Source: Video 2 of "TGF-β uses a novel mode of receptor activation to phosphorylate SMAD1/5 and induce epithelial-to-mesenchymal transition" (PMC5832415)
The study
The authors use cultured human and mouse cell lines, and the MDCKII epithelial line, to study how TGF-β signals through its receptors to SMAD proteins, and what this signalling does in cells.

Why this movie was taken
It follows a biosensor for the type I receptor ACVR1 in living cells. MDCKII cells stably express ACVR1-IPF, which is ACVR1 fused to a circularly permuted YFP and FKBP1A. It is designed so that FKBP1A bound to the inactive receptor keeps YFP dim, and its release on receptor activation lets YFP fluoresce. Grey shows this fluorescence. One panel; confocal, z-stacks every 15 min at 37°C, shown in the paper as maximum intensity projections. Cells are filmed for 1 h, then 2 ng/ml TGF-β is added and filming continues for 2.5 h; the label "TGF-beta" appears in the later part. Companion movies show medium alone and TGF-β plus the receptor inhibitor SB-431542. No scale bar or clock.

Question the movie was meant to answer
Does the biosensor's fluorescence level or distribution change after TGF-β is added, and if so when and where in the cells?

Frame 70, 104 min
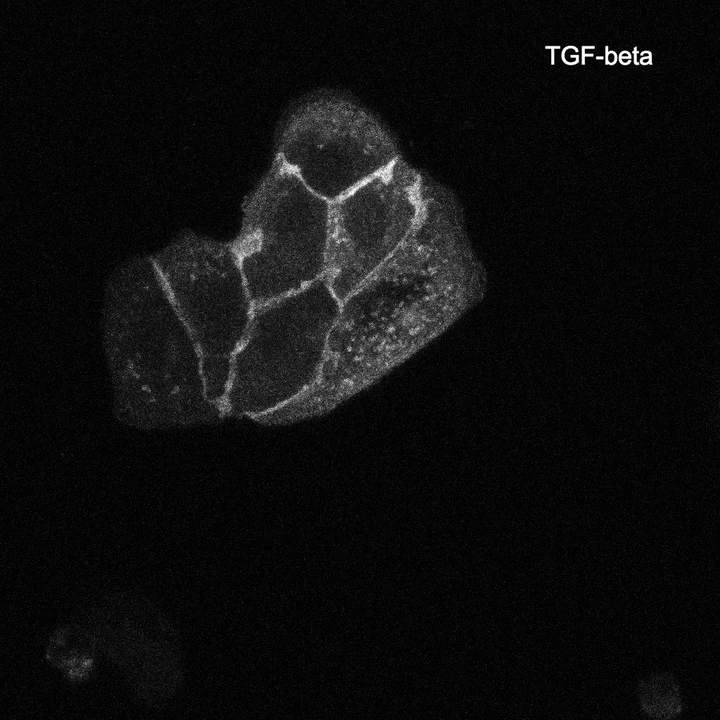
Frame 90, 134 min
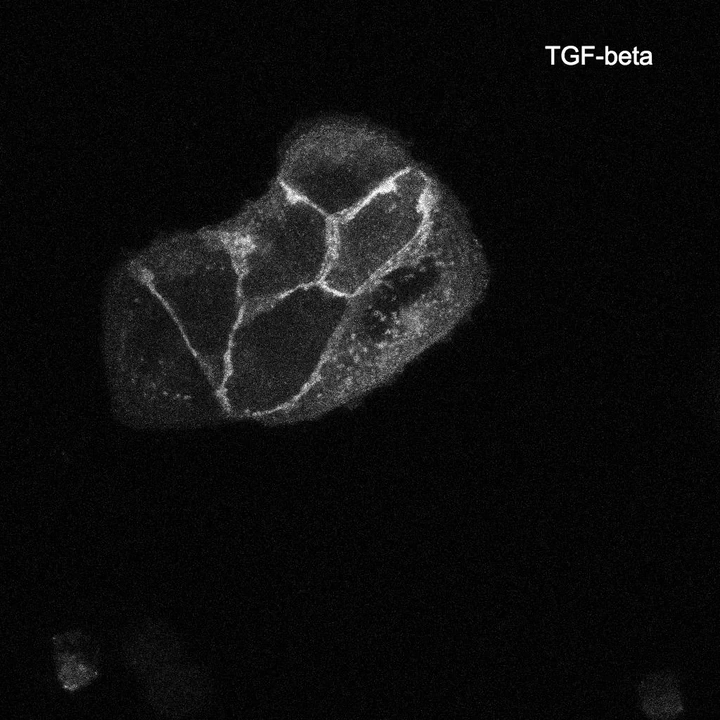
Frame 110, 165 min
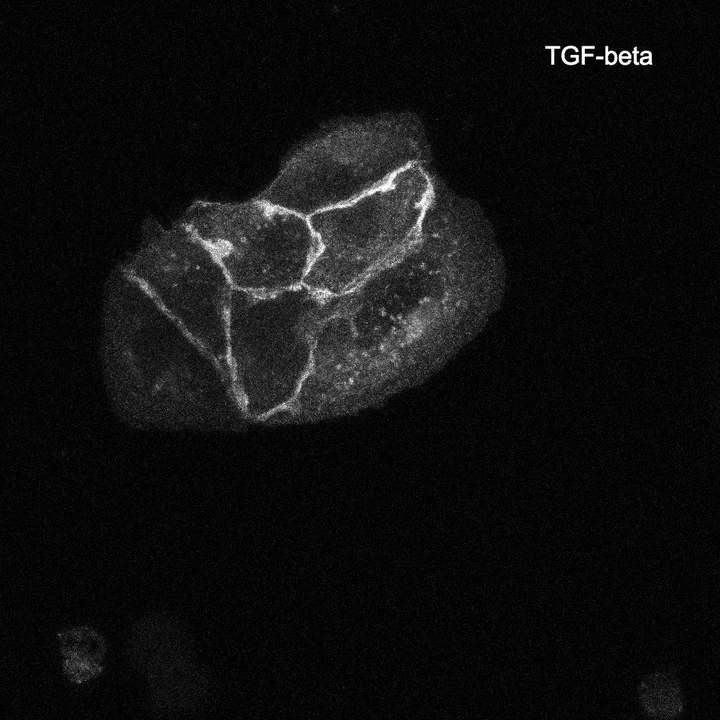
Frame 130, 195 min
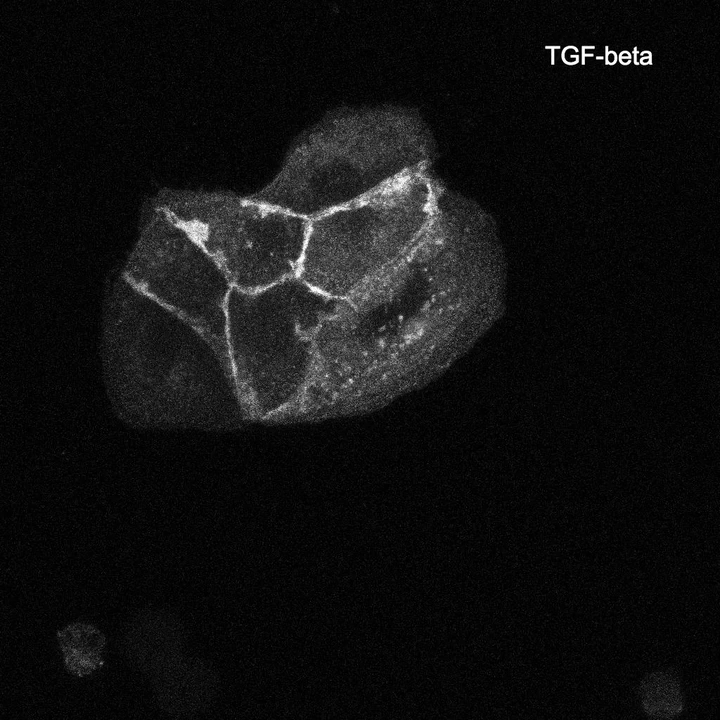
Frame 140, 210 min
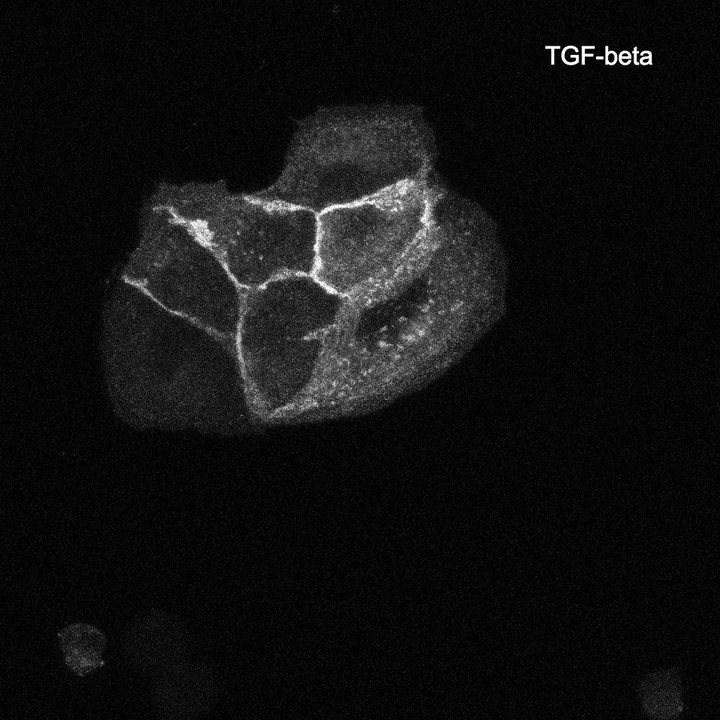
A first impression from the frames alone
ACVR1 sensor signal rises late and keeps climbing for hours, unlike a fast receptor switch. Frames: no clear general rise at 74 min. Single contacts brighten from 89 min, and the island total reaches about +7% at 104 min, +30% at 165 min and +44% at 210 min (earlier measurements), with little sign of a plateau. Established: type I receptor activation and SMAD phosphorylation usually begin within minutes, and TGF-β-induced SMAD1/5 phosphorylation is typically transient, peaking around an hour. Inference: the sensor may report accumulated FKBP1A-free receptor that outlasts signalling, slow dissociation of the tethered FKBP1A, or delivery of more receptor. FKBP1A release and SMAD1/5 output would then be partly uncoupled. Control islands also drift upward by about 20%, so only part of the rise can be ligand-specific.

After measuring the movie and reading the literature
Slow receptor-sensor rise is real but already published
In the one TGF-β island of this movie the ACVR1 sensor brightens for two and a half hours, more than in the two control islands that also brighten, and the paper already plots and discusses this slow rise.

The decisive tests for mechanism, ligand removal, a late inhibitor, a constitutively fluorescent receptor, are in none of the six movies, so the cause of this rise is untested. What can be checked is the rise itself.

ACVR1-IPF is meant to be dark while FKBP1A sits on the inactive receptor and to glow on its release. In the one MDCKII island given TGF-β, the background-subtracted total reaches 1.06 of its 60 min value at 105 min, 1.29 at 165 and 1.43 at 210. From 90 min it climbs about 22% per hour, against 5% in the one medium island and 11% in the one inhibitor island. Clipping does not explain it. In NIH-3T3 the single TGF-β film again rises most, but all four control films rise too.

Several measurements go against a simple ligand story. Interior patches brighten in 6 of 7 TGF-β cells but also in 6 of 7 medium and 5 of 7 inhibitor cells; medians are 1.80, 1.45 and 1.13, with overlapping ranges. The inhibitor field was rising 17% per hour before anything was added. Narrow bright structures, mostly contacts, gain more in the inhibitor field than with TGF-β. The island contracts before ligand and re-spreads later, which changes projected brightness. And the late start cannot be trusted: the first image after addition dips in both TGF-β and inhibitor fields, and the TGF-β field is displaced then. The ligand claim therefore rests on the paper's three fields and flow cytometry, not on this island.

The puzzle is the authors' own. Figure 4B plots the near-linear rise, a supplement shows pSMAD1/5 in the same cells raised at 1 h and gone at 4 h, and the Discussion contrasts the two, concluding that ACVR1 can be continuously activated and that an induced phosphatase may act on pSMAD1/5.

Their reading remains one of several. A rising sensor may mean continuing activation, lingering FKBP1A-free receptor, or more sensor protein. The MDCKII GFP blot looks heavier after TGF-β, but it is one overexposed blot and 1 h BMP4 looks similar; the NIH-3T3 band shows no clear rise. In endothelial cells Smad7 and PP1α stop TGF-β/ALK1 signalling at the receptor, so where the brake lies is a fair question, which these films cannot answer. Adding SB after the rise while measuring sensor abundance would decide. The observation is confirmed but already published; only the alternative reading is new, and it is untested.

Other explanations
1. More sensor protein or delivery to the surface (about 25% as the main cause). For: the MDCKII GFP band looks heavier at 1, 4 and 8 h TGF-β than at 0 h; 4 of 4 controls also rise. Against: 1 overexposed blot, uneven lanes, 1 h BMP4 similar; the NIH-3T3 GFP band shows no clear rise. Untested by movie.
2. Shape, projection or focus (contributes; about 10% as the main cause). For: area changes by 25% before ligand while the mean rises. Against: the total rose only 4.6%/h before ligand and 22%/h after.
3. Field-to-field drift alone (about 10%). For: SB rose 17%/h before addition; per-cell counts do not separate TGF-β from medium. Against: three-field statistics and flow cytometry in the paper, and the same ordering in NIH-3T3.
4. A slow sensor lagging a receptor switch already finished: not separable without wash-out or late inhibitor. Detector saturation is excluded.

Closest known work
Nearest: the source paper PMC5832415 (opened): same rise, same contrast with transient pSMAD1/5, read as continuous ACVR1 activation. What is left as new is only the untested alternative reading (lingering FKBP1A-free or more abundant sensor).
PMC1479810 (opened, passages): TGF-β/ALK1 pSMAD1/5 in endothelial cells peaks at 45 min, gone by 3 h, prolonged by cycloheximide; Smad7 recruits PP1α to the receptor. Same transient output, brake placed at the receptor, no sensor.
PMC6679586 (opened, passages): TGF-β depletes surface receptors and makes cells refractory, BMP4 and activin are integrated over time; no ACVR1 sensor.
PMC6688100 (opened, passages): related Tkv sensor TIPF as a map of active receptor in fly germline; no such kinetics in those passages.
PMC8280795 (opened, passages): activin A clustering of ACVR1; no IPF sensor found.
PMC9885706 (abstract only): FKBP12 restrains ALK2. Michel et al. 2011 was not found in the search.

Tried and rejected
Onset time as biology: rejected, the first image after addition dips in TGF-β and SB. Contact-specific activation: rejected, narrow structures rise more with SB. Per-cell separation of TGF-β from medium: failed, 6 of 7 and 6 of 7 rise, ranges overlap; hand-placed patches, nuclei and vesicles not excluded. Plateau: none in the total. Clipping: negligible. First masks merged islands in SB and gave false jumps; remade in a check. NIH-3T3 background falls over time (10th percentile 19 to 17), so raw field means give a flat medium curve like Figure 4-supplement 1F, whereas the background-subtracted medium film rises x2.4; that the authors used raw means is only my inference.

